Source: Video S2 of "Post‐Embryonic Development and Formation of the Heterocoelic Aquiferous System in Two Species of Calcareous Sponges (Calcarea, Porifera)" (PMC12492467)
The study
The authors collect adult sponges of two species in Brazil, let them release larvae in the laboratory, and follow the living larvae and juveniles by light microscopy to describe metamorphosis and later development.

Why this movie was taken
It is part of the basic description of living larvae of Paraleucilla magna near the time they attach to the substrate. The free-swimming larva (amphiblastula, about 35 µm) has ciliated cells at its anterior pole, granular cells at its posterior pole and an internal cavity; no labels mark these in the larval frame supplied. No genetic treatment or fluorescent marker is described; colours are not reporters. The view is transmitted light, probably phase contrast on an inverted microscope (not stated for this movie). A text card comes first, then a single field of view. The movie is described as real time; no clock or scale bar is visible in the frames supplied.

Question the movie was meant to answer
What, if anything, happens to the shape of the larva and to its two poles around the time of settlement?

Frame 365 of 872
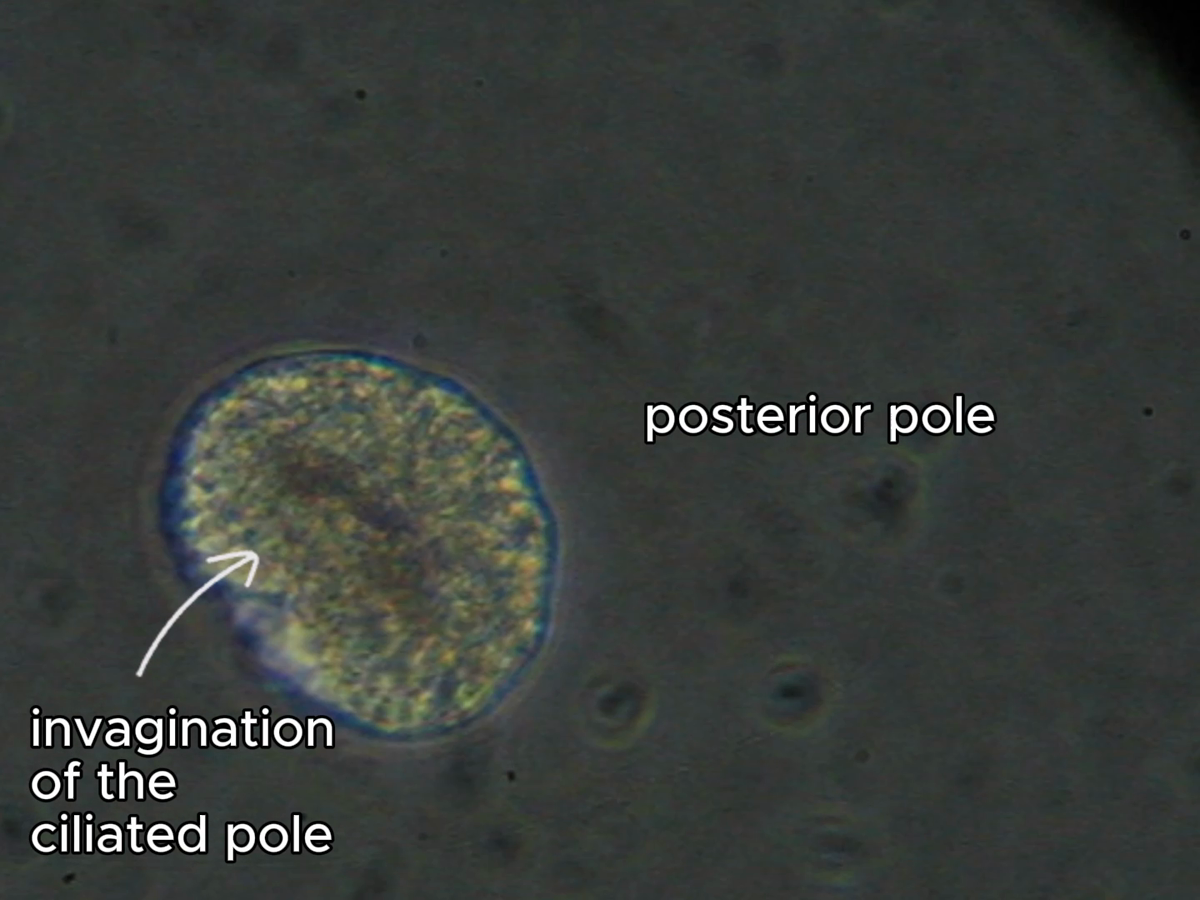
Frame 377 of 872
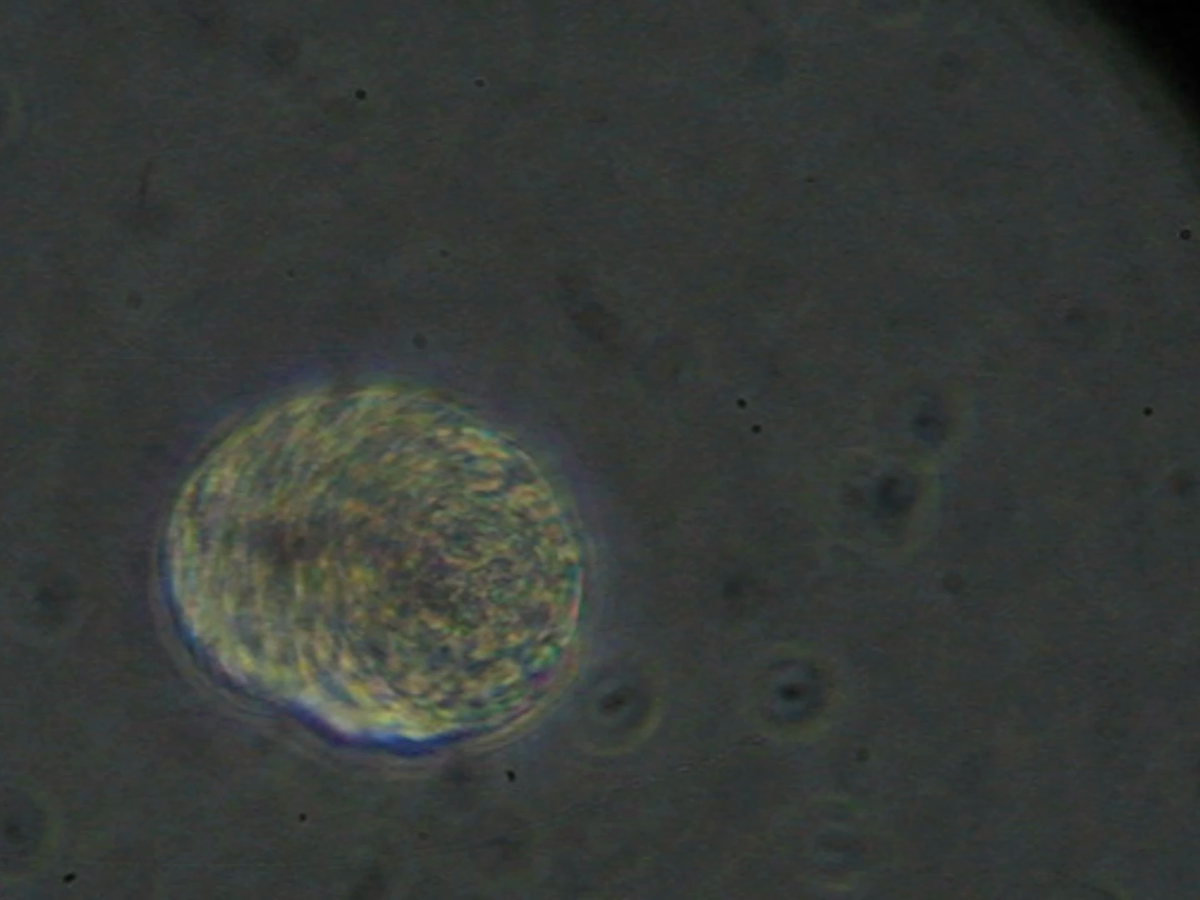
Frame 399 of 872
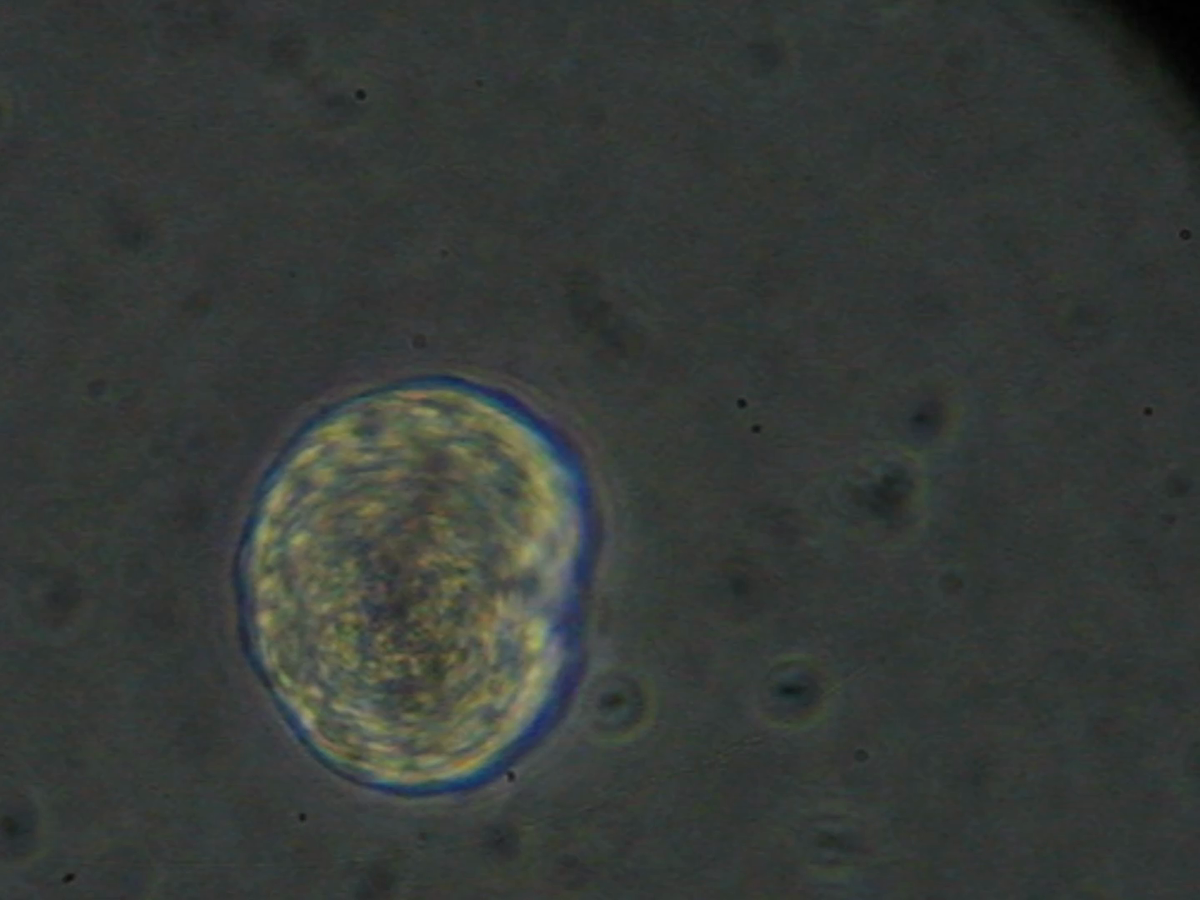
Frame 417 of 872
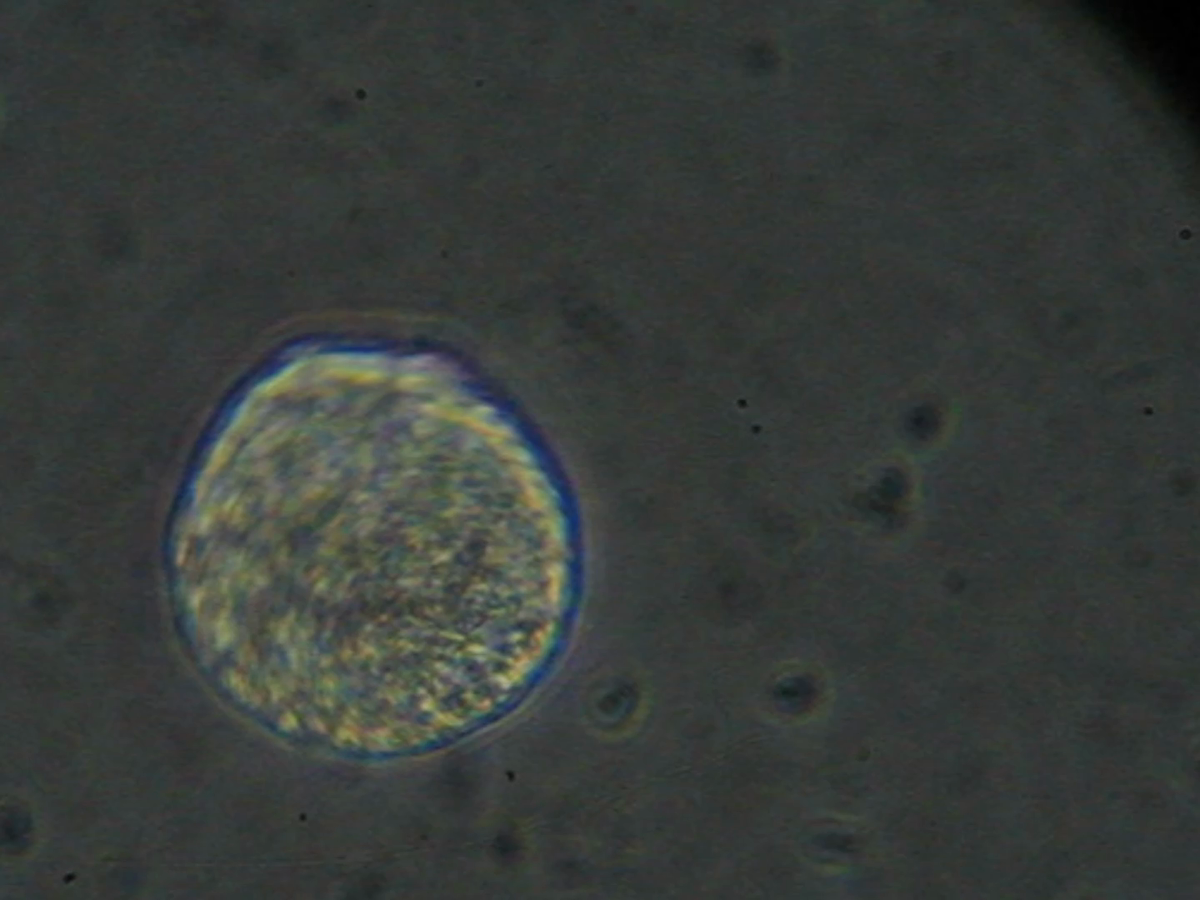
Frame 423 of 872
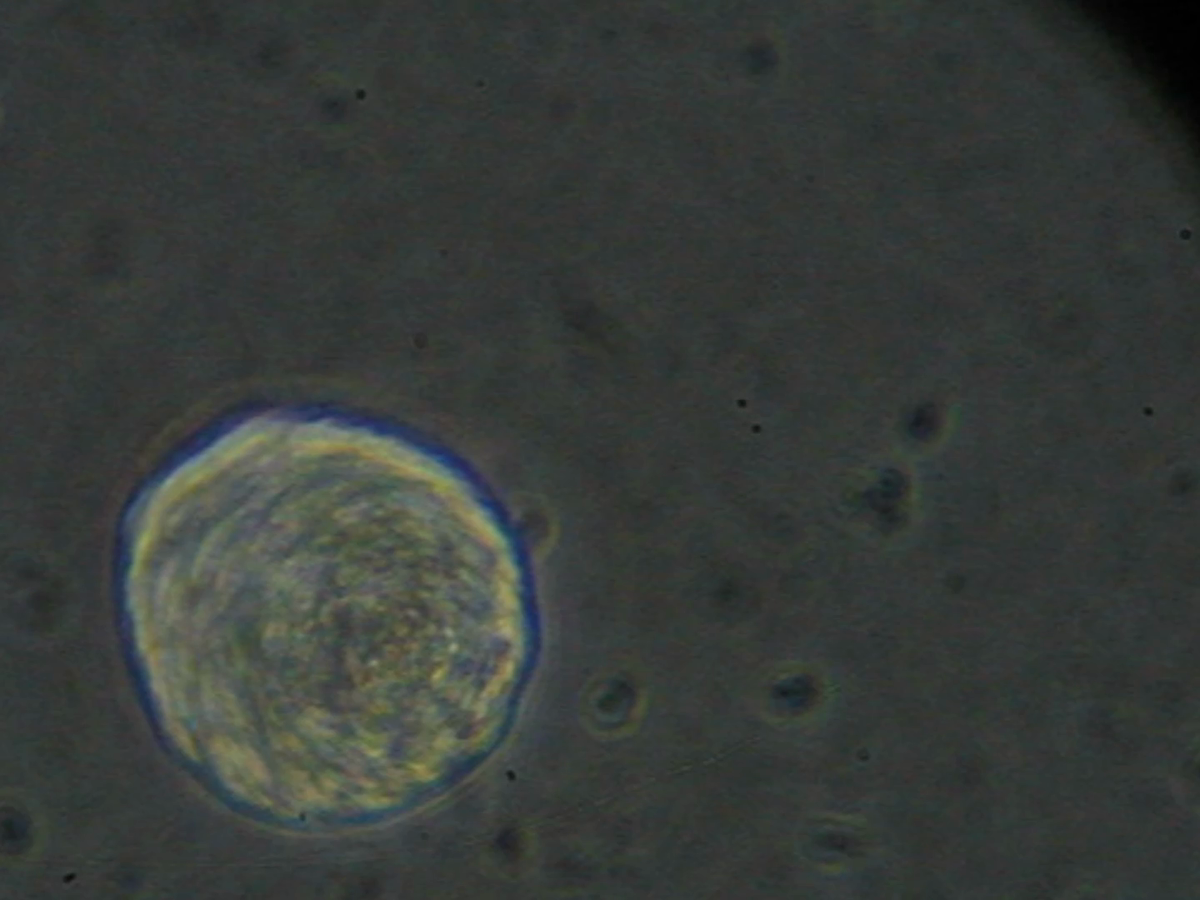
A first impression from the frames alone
The larva appears to turn the same way on camera whichever pole faces the viewer. Seen: the folded face passes counter-clockwise on the image from one side (335) through bottom (376) and opposite side (397-399) to top (417). The blunt corner continues the same way into the posterior-pole view (423-438), and the scalloped flank also goes counter-clockwise at the ciliated-pole view (643-765). Established: a spin fixed to the body's own polar axis should reverse its apparent sense when the larva is seen from the opposite pole. Inference: if the sense truly stays the same, at least part of the turning is set by the substrate, a nearby surface or a swirl in the water rather than by axial spin alone. One larva and few turns make this tentative.

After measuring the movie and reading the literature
Sponge larva pivots one way at both poles
One sponge larva about to settle made two bouts of counter-clockwise turning on camera, one near each labelled end-on view with a long pause between them, and in the first bout it clearly pivoted about the viewing axis and did not only spin about its own head-to-tail axis.

What cannot be tested comes first: these files hold no beads, no dead larvae, no distance to the surface and no image orientation, so the cause of the turning is untested. The result concerns one larva.

A calcareous sponge larva swims with cilia on its front half. If it only spun about its front-to-back axis, its turning would look opposite from its two ends. The first reader noticed that it looks the same from both.

In this larva, 2 of 2 turning bouts are counter-clockwise. Going from side view into the view labelled posterior pole (371-429), 19 of 20 steps are counter-clockwise and none clockwise, about 300 degrees in all. Around the view labelled ciliated pole, 7 of 7 steps going in (+34 degrees) and 7 of 7 coming out (+67 degrees) are counter-clockwise. The last set matches weakly, but its sign flips in 8 of 8 steps when time is reversed, and 7 of 8 matches exceed every one of 40 unrelated pairs. Artificial turns were recovered exactly and dust gave about zero.

Several measurements go against a single steady turn. The labelled end-on views are mostly freeze frames. The turning dies within two steps after the posterior view and stalls at 521-645, drifting slightly clockwise. After frame 801 it is near zero. Hence 'partly confirmed'.

The apparent paradox has a simple answer. In the first bout the fold moves from lower left through bottom to upper right, and the long axis sweeps 141 degrees in the image plane in 11 of 11 steps. The larva pivots like a compass needle about the viewing axis, which axial spin cannot do. It tilts separately at 575-645. In the second bout the rim appears to sweep the same way, judged by eye. That view is oblique, and which pole faces the lens rests on the authors' labels.

So axial spin alone is out, but neither surface control nor a swirl is shown. The stall and Video S1 speak against a fixed surface-imposed sense: there one P. magna larva pivots in-plane clockwise in 60 of 62 steps while circling in place, and a passing particle does not circle. The difference may reflect the boundary, as in bacteria, a mirrored camera path, or individual variation.

The source paper already reports clockwise rotation at the surface and rotation during substrate testing; Figures 1-3 plot no rotation. Circling near surfaces is well known. What remains new is the signed pivot and stall of one settling larva: real, modest, and a new case of a known kind.

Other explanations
1. Axial spin only, seen from both ends: about 0.03. The first bout excludes it directly. Axial spin mixed in is not excluded, especially close to the end-on frames.
2. Background swirl: about 0.1. In S2 dust does not turn, but it is probably stuck down; no streaks of drifting matter is weak evidence with no tracer known to be free. The stop and restart argues against a steady swirl. In S1 one drifting particle crosses on a gently bent path in about 130 frames without circling; that speaks for S1 only.
3. Same pole or an oblique flank faces the viewer in both bouts: about 0.25. Transmitted light gives no depth sign, and fold or rim is at the edge both times. It removes the apparent paradox but not the in-plane pivot.
4. Editing or mirroring inside S2: about 0.03; dust and field edge stay put across the cuts. Mirroring between S1 and S2 cannot be excluded.

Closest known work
NEAREST OPENED: PMC12492467 itself: reports clockwise larval rotation at the surface and rotation while testing the substrate. Left as new: the signed CCW turning of one S2 larva, that its first bout is an in-plane pivot, and the stall.
PMC4438609 (opened in passages): E. coli circles clockwise near a solid wall and counter-clockwise near liquid-air; same idea of boundary-set sense, but bacteria with counter-rotating flagella.
PMC3794946 (opened in passages): cites near-wall circling of bacteria as well known; ciliates held at water-air; no signed pivot.
PMC4031186 (opened): demosponge larval behaviour; no match for rotation words.
PMC8187229 (not opened; abstract): model multi-ciliated swimmers spin about the main axis.
Nine searches found no paper scoring signed amphiblastula rotation from both poles; non-open classics were not searchable.

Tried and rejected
Dense optical flow gave CCW in the first bout but read about 2 deg where registration gives 15, and clockwise values of 1-2 deg in parts of the stall; replaced by registration. First segmentation was upset by labels and redone. Whole-field dust drift was spoiled by labels or refocus in two windows; used only for 521-579. Two-step registration at 755-779 is at null level. Depth sign from focus could not be obtained. My first draft said the turning is the same just after the posterior view; a check shows it dies within two steps, so that is withdrawn.

